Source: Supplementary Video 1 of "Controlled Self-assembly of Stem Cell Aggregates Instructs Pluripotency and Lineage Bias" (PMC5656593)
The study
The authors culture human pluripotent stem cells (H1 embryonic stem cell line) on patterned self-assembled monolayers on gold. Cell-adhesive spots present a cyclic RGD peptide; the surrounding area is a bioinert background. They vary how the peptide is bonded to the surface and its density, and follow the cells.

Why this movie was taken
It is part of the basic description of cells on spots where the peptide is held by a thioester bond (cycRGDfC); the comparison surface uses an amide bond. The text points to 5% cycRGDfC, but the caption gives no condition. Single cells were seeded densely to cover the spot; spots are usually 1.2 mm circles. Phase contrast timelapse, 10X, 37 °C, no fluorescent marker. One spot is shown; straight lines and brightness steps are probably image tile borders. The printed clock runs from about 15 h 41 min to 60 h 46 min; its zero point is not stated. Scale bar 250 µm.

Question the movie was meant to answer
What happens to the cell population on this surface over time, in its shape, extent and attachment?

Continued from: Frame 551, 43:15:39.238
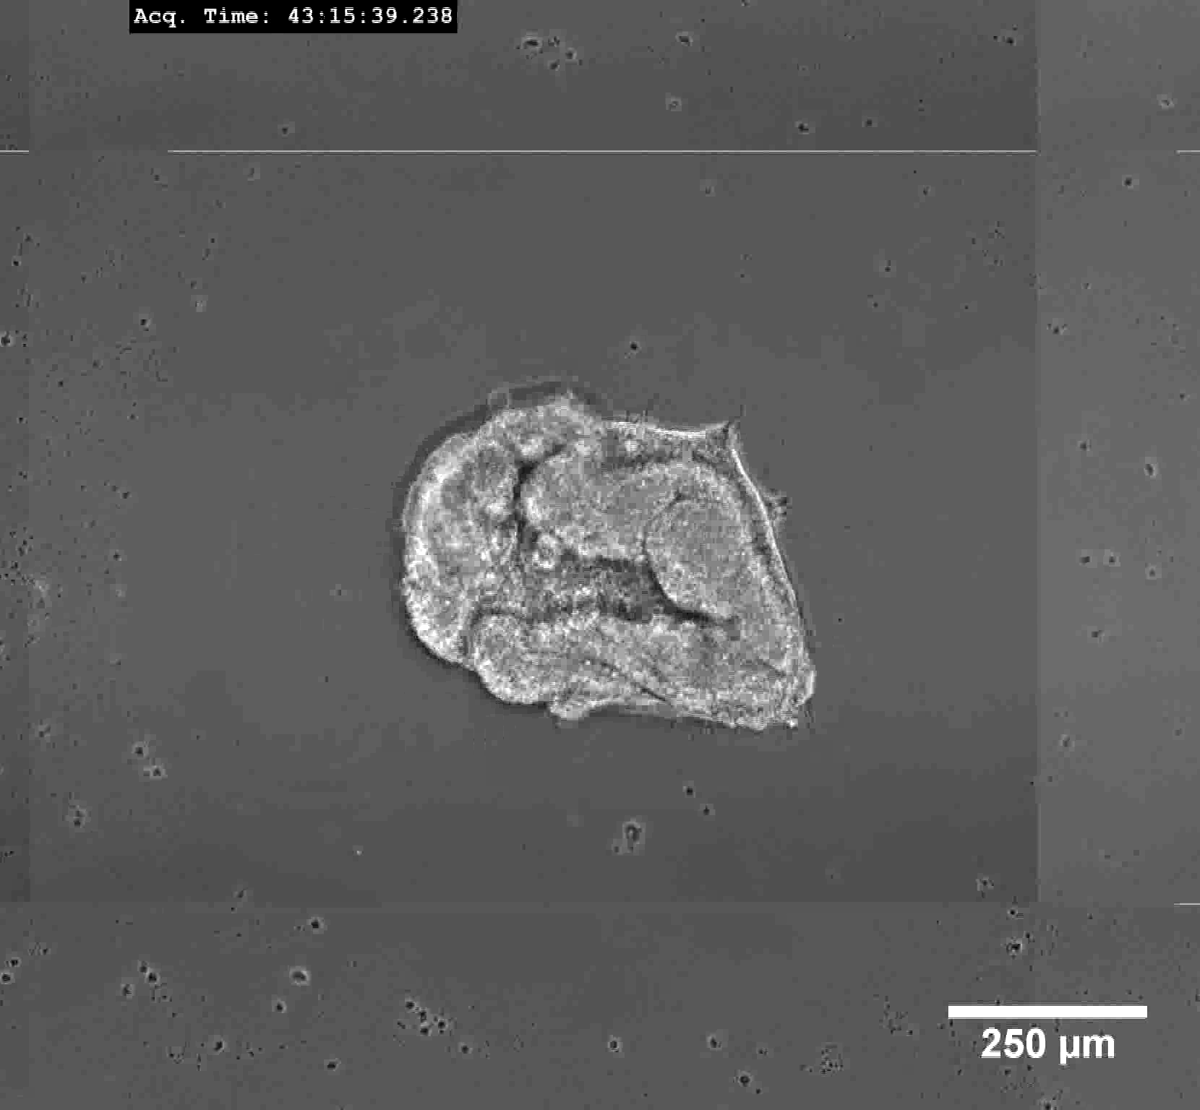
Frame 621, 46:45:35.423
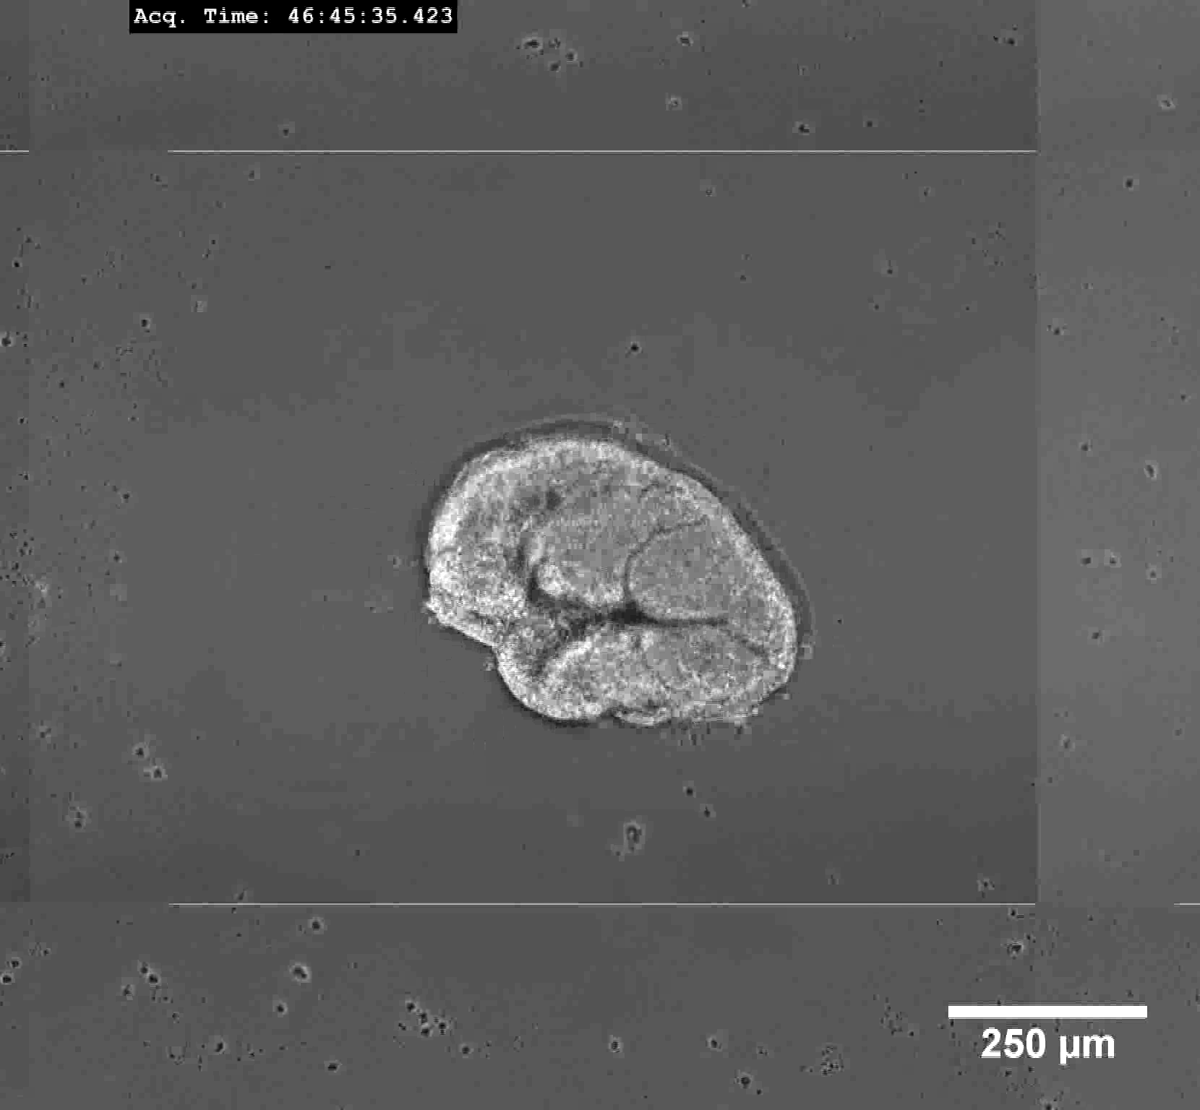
With its last strong corners gone, the sheet is rounding into a thick, lobed aggregate about 490 µm long and 340 µm across, as cell-cell tension meets little resistance from the surface. The upper right anchor failed within the first half hour. The flank then caught at a small spiky point lower down, sharpest at 44:15, which let go by 44:45 and left only fibres. The margin there ended up smooth, about 60-80 µm further in, while the lower right corner rounded off.

The folded tissue has nearly closed over the centre. The upper lobe's inner lip advanced roughly 50 µm, mostly by 44:45, reducing the open slot to a dark crease between lobes that press together but keep their boundaries, so they have not visibly fused. Afterwards change slowed to gradual rounding, with the left margin drifting inward about 30 µm overall.

The lower edge barely moved and still bears fine fibres, so residual attachment probably lies there and beneath the mass, out of view.

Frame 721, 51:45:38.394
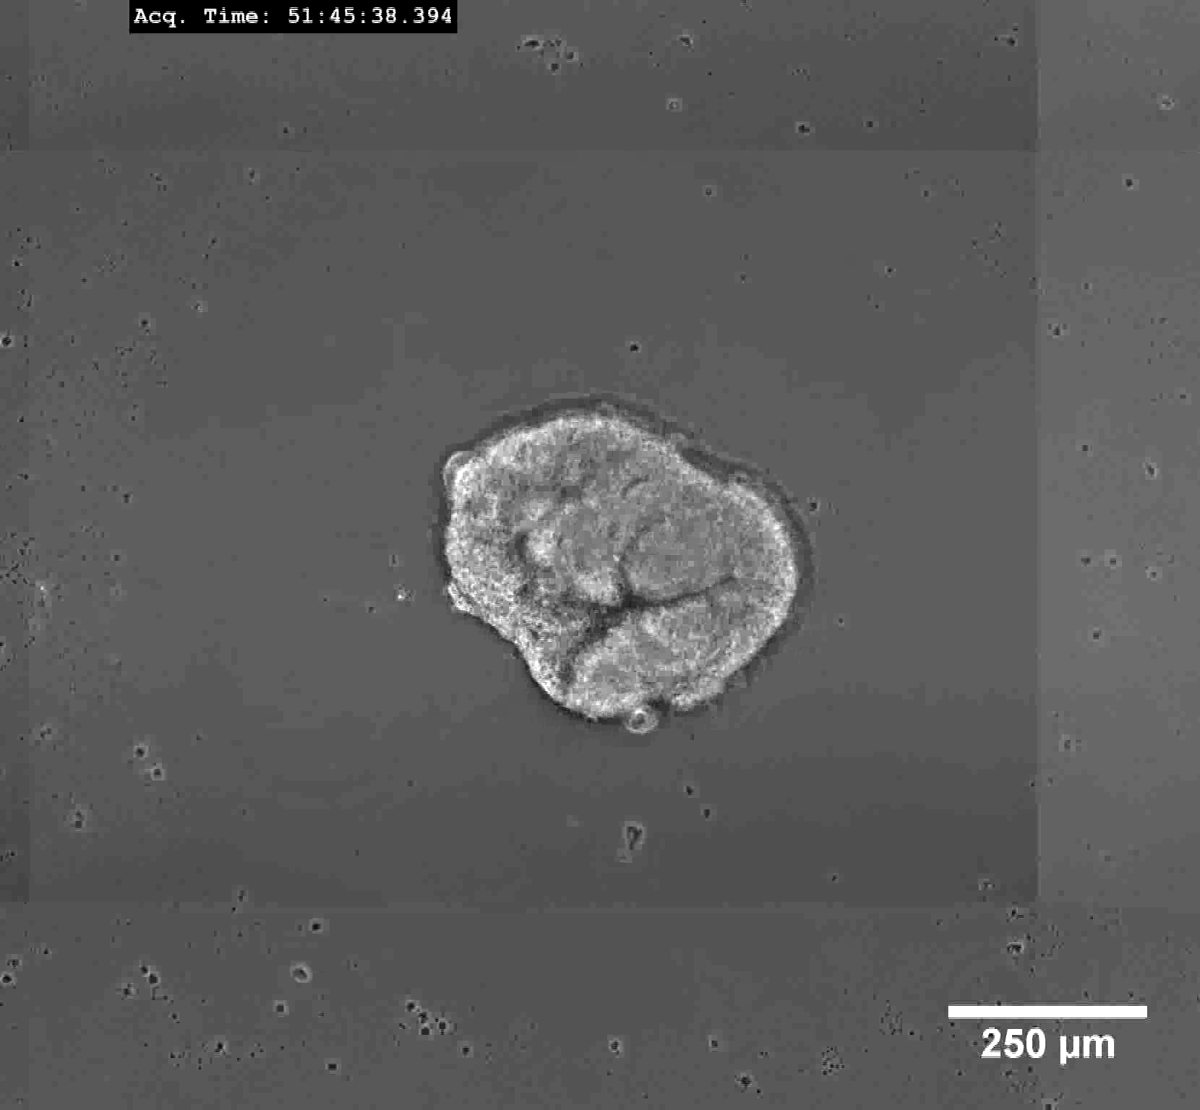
The aggregate has lost its last visible edge grips and is now rounding slowly, as a cohesive tissue does when surface tension outweighs adhesion. The fine fibres along the lower edge thinned from 47:45, but a few persisted to about 48:45 before vanishing, and the lower right corner became a smooth curve. The aggregate changed from about 490 by 340 µm to 455 by 350 µm along its long and short axes with almost the same projected area, so it is changing shape more than shrinking.

The lower lobe swung upward on the right, tilting the central crease, while the upper and upper right margins bulged outward by roughly 20-30 µm, mostly after 49:45. Tissue is probably flowing or swivelling around a residual hold underneath, because the mass has not drifted away, although a settled, unattached aggregate could also stay put. The creases narrowed and partly faded, consistent with lobes adhering, but fusion is not proven.

Small rounded bodies appeared at the lower margin, then the upper left. They may be extruded, dying cells or small buds; phase contrast cannot distinguish these.

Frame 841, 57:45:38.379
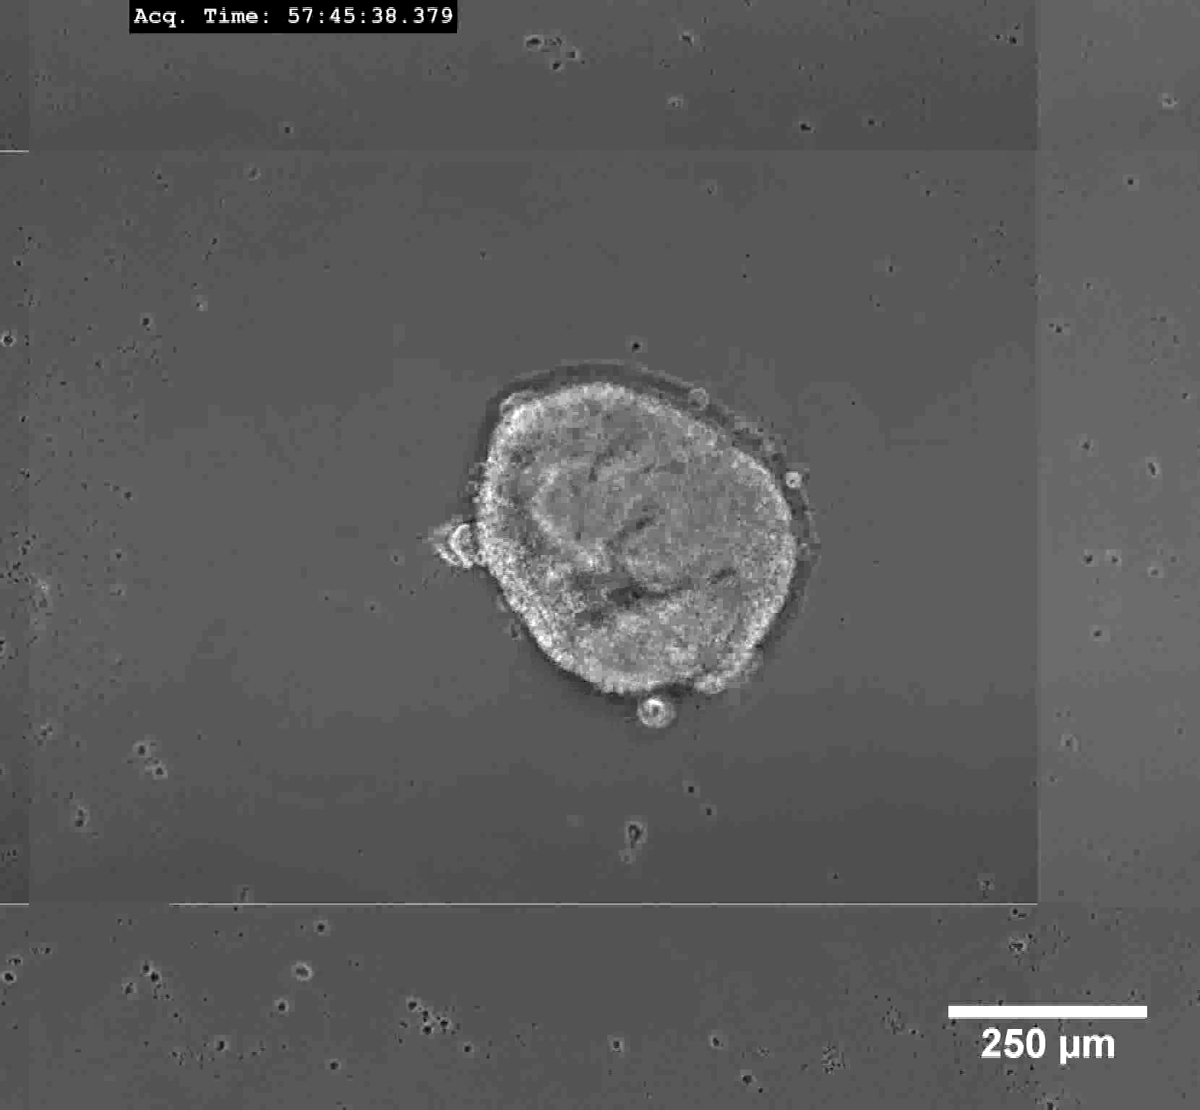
The aggregate is still rounding, from a lobed mass of about 455 by 350 µm to a smoother oval about 435 by 365 µm with no loss of projected area, as cohesion between cells outweighs what grip remains. The upper right concavity straightened by 54:45 and later bulged outward, while the lower left flank filled in. The creases broke into short dark patches, so the lobes are probably adhering and rearranging into one tissue, though true fusion is not shown.

The left margin came in about 40 µm, while the top advanced and the bottom withdrew by roughly 30-40 µm. Surrounding debris stayed put, so the mass really shifted, which weakens my suggestion of a firm residual hold underneath; any remaining contact is probably weak or changing.

A small bud on the left flank was left protruding as the margin retreated, becoming a spiky fan by 56:45. Its cells may be regripping residual RGD. Rounded bodies around the rim suggest limited shedding; their viability is unknown.

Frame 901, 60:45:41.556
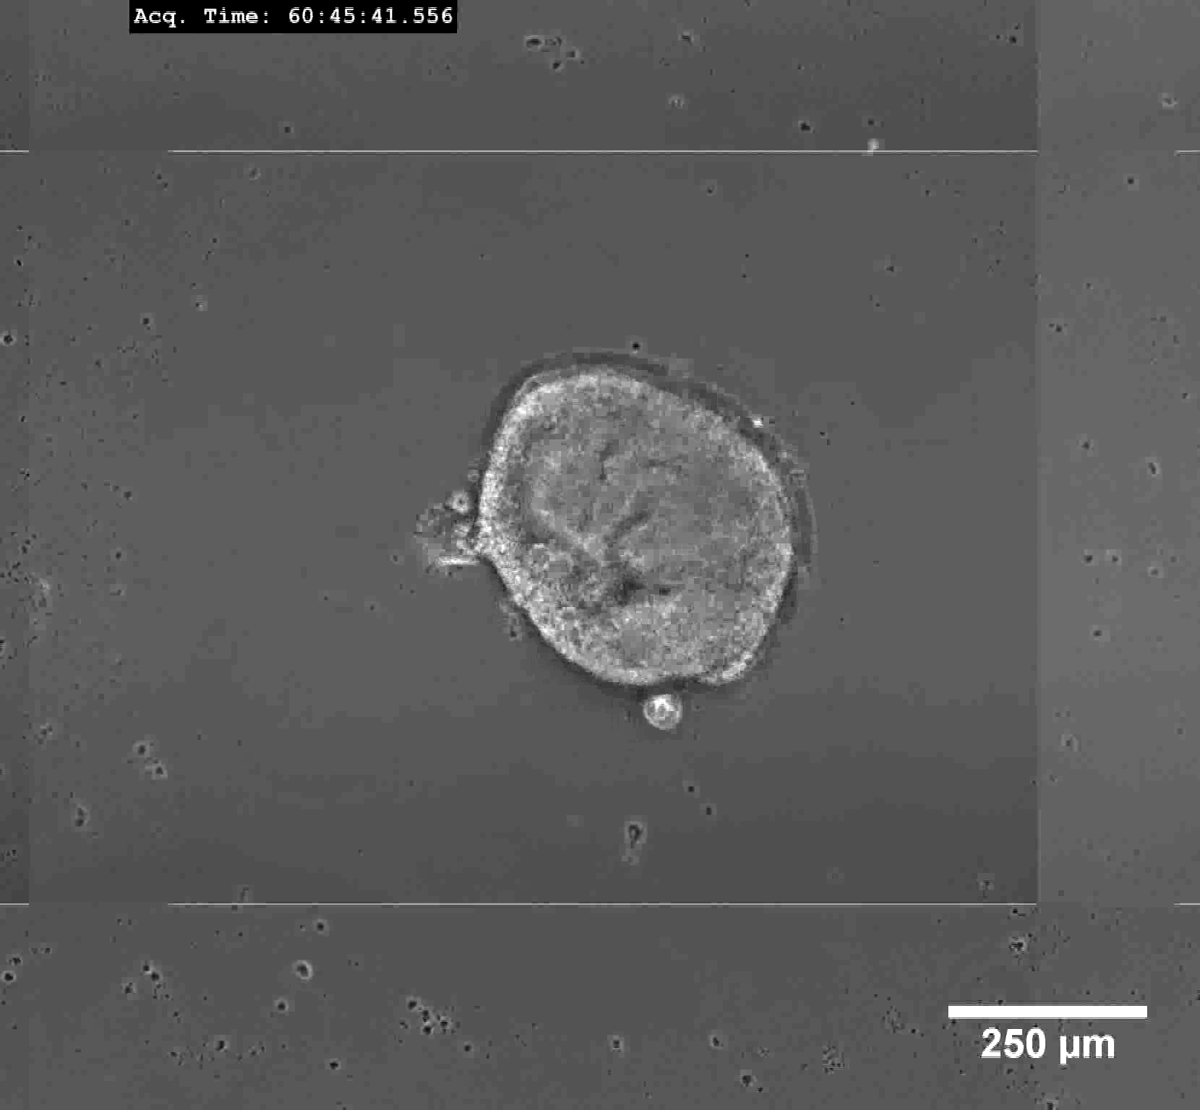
The aggregate's rounding has nearly stopped short of a circle: it holds a smooth oval about 435 by 360 µm whose axes and projected area barely changed in this interval, so cohesion and its internal resistance look close to balanced. Fusion is less uniform than I suggested: the lower right crease faded early, but a central crease persists and another above it sharpened, so some lobes probably keep separate surfaces. The rim grew smoother, and the whole mass shifted upward by only about 10-15 µm.

The left bud is the active site. It contracted by 58:15, then re-spread from about 58:45 into a flat fan reaching roughly 80 µm outward, drawing the aggregate's margin to a point. This supports regripping, so the surface, or matrix the cells left there, probably remains partly adhesive.

Over the movie, the sheet's projected area fell from about 1.08 to 0.12 mm², roughly a ninth, while the population stayed mostly together. Tension overcoming anchorage could explain this, but whether thioester bonds, monolayer or integrins failed remains unresolved.

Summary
Human embryonic stem cells form one cohesive sheet whose contractility, carried through cell-cell junctions, probably pulls against integrin grips on RGD. At 15:41 the sheet filled a spot about 1.2 mm across, with a scalloped, spiky edge and a few internal gaps. Some gaps first widened, but by 21:45 cells had sealed them all, and a fine-grained, probably crowded centre then spread. From about 22 to 36 h the edge lost grips locally and sometimes regained them, hanging from fewer, more widely spaced anchors, while the covered area fell only from about 1.08 to 1.00 mm². Failure then accelerated: most flanks had slipped by 39:45 (0.88 mm²), and between 39:45 and 43:15 the corners gave way in half-hour steps, the rim recoiling by up to about 280 µm and the area falling to about 0.17 mm². Freed tissue apparently folded over a centre that stayed in place until about 42:15. The last strong corners failed by 44:45. The folded mass then rounded slowly, with little change in area after about 47:45, into a thick oval aggregate about 435 by 360 µm by 60:45. Tension outrunning anchorage is my inference; neither force nor actin was measured.

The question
The population begins as a flat sheet over the whole spot, detaches from the edge inward and gathers into one compact aggregate, its projected area falling to about a ninth. The movie answers this clearly for shape and extent: compare 15:41, 36:15, 40:15, 43:15 and 60:45. It answers attachment only partly. The lost edge grips and nearly bare vacated surface show release, but contact beneath the aggregate is hidden. The movie cannot say whether thioester bonds, monolayer or integrins failed, nor whether an amide surface would hold, and one spot of unstated peptide density gives no measure of reproducibility. Cell number and pluripotency are not shown.

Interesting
First, detachment behaved like a cascade: hours of local slipping, then collapse within about 3.5 h. Surviving anchors probably inherited the load, either as crowding or contractility rose or as peptide was gradually lost from the surface; thioesters can be exchanged by free thiols (PMC9441695). I am fairly sure of the timing, less of the cause. In other hESC colonies most traction lies at the edge and points inward (PMC4585749), which fits failure starting there. Traction force cannot be read on gold, so test with blebbistatin, laser cutting of single anchors, varied seeding density and peptide measurements over time.

Second, the rim appeared to fold over the centre (40:15 to 43:15): between 40:15 and 40:45 cell patterns just ahead of the advancing right-hand lip stayed in place. This could enclose the apical surface and leave basal surfaces outside, affecting later differentiation. Folding is likely; the polarity is a guess. Confocal imaging with podocalyxin, ZO-1 and laminin would test it.

Third, a left-hand bud re-spread from about 58:45, so cells can apparently still grip at least part of the vacated area. Whether they use remaining RGD or deposited matrix is unknown, and one bud is weak evidence. Reseed fresh cells after removal, with RGD competitor or integrin blockers, stain for matrix and measure the remaining peptide by mass spectrometry.

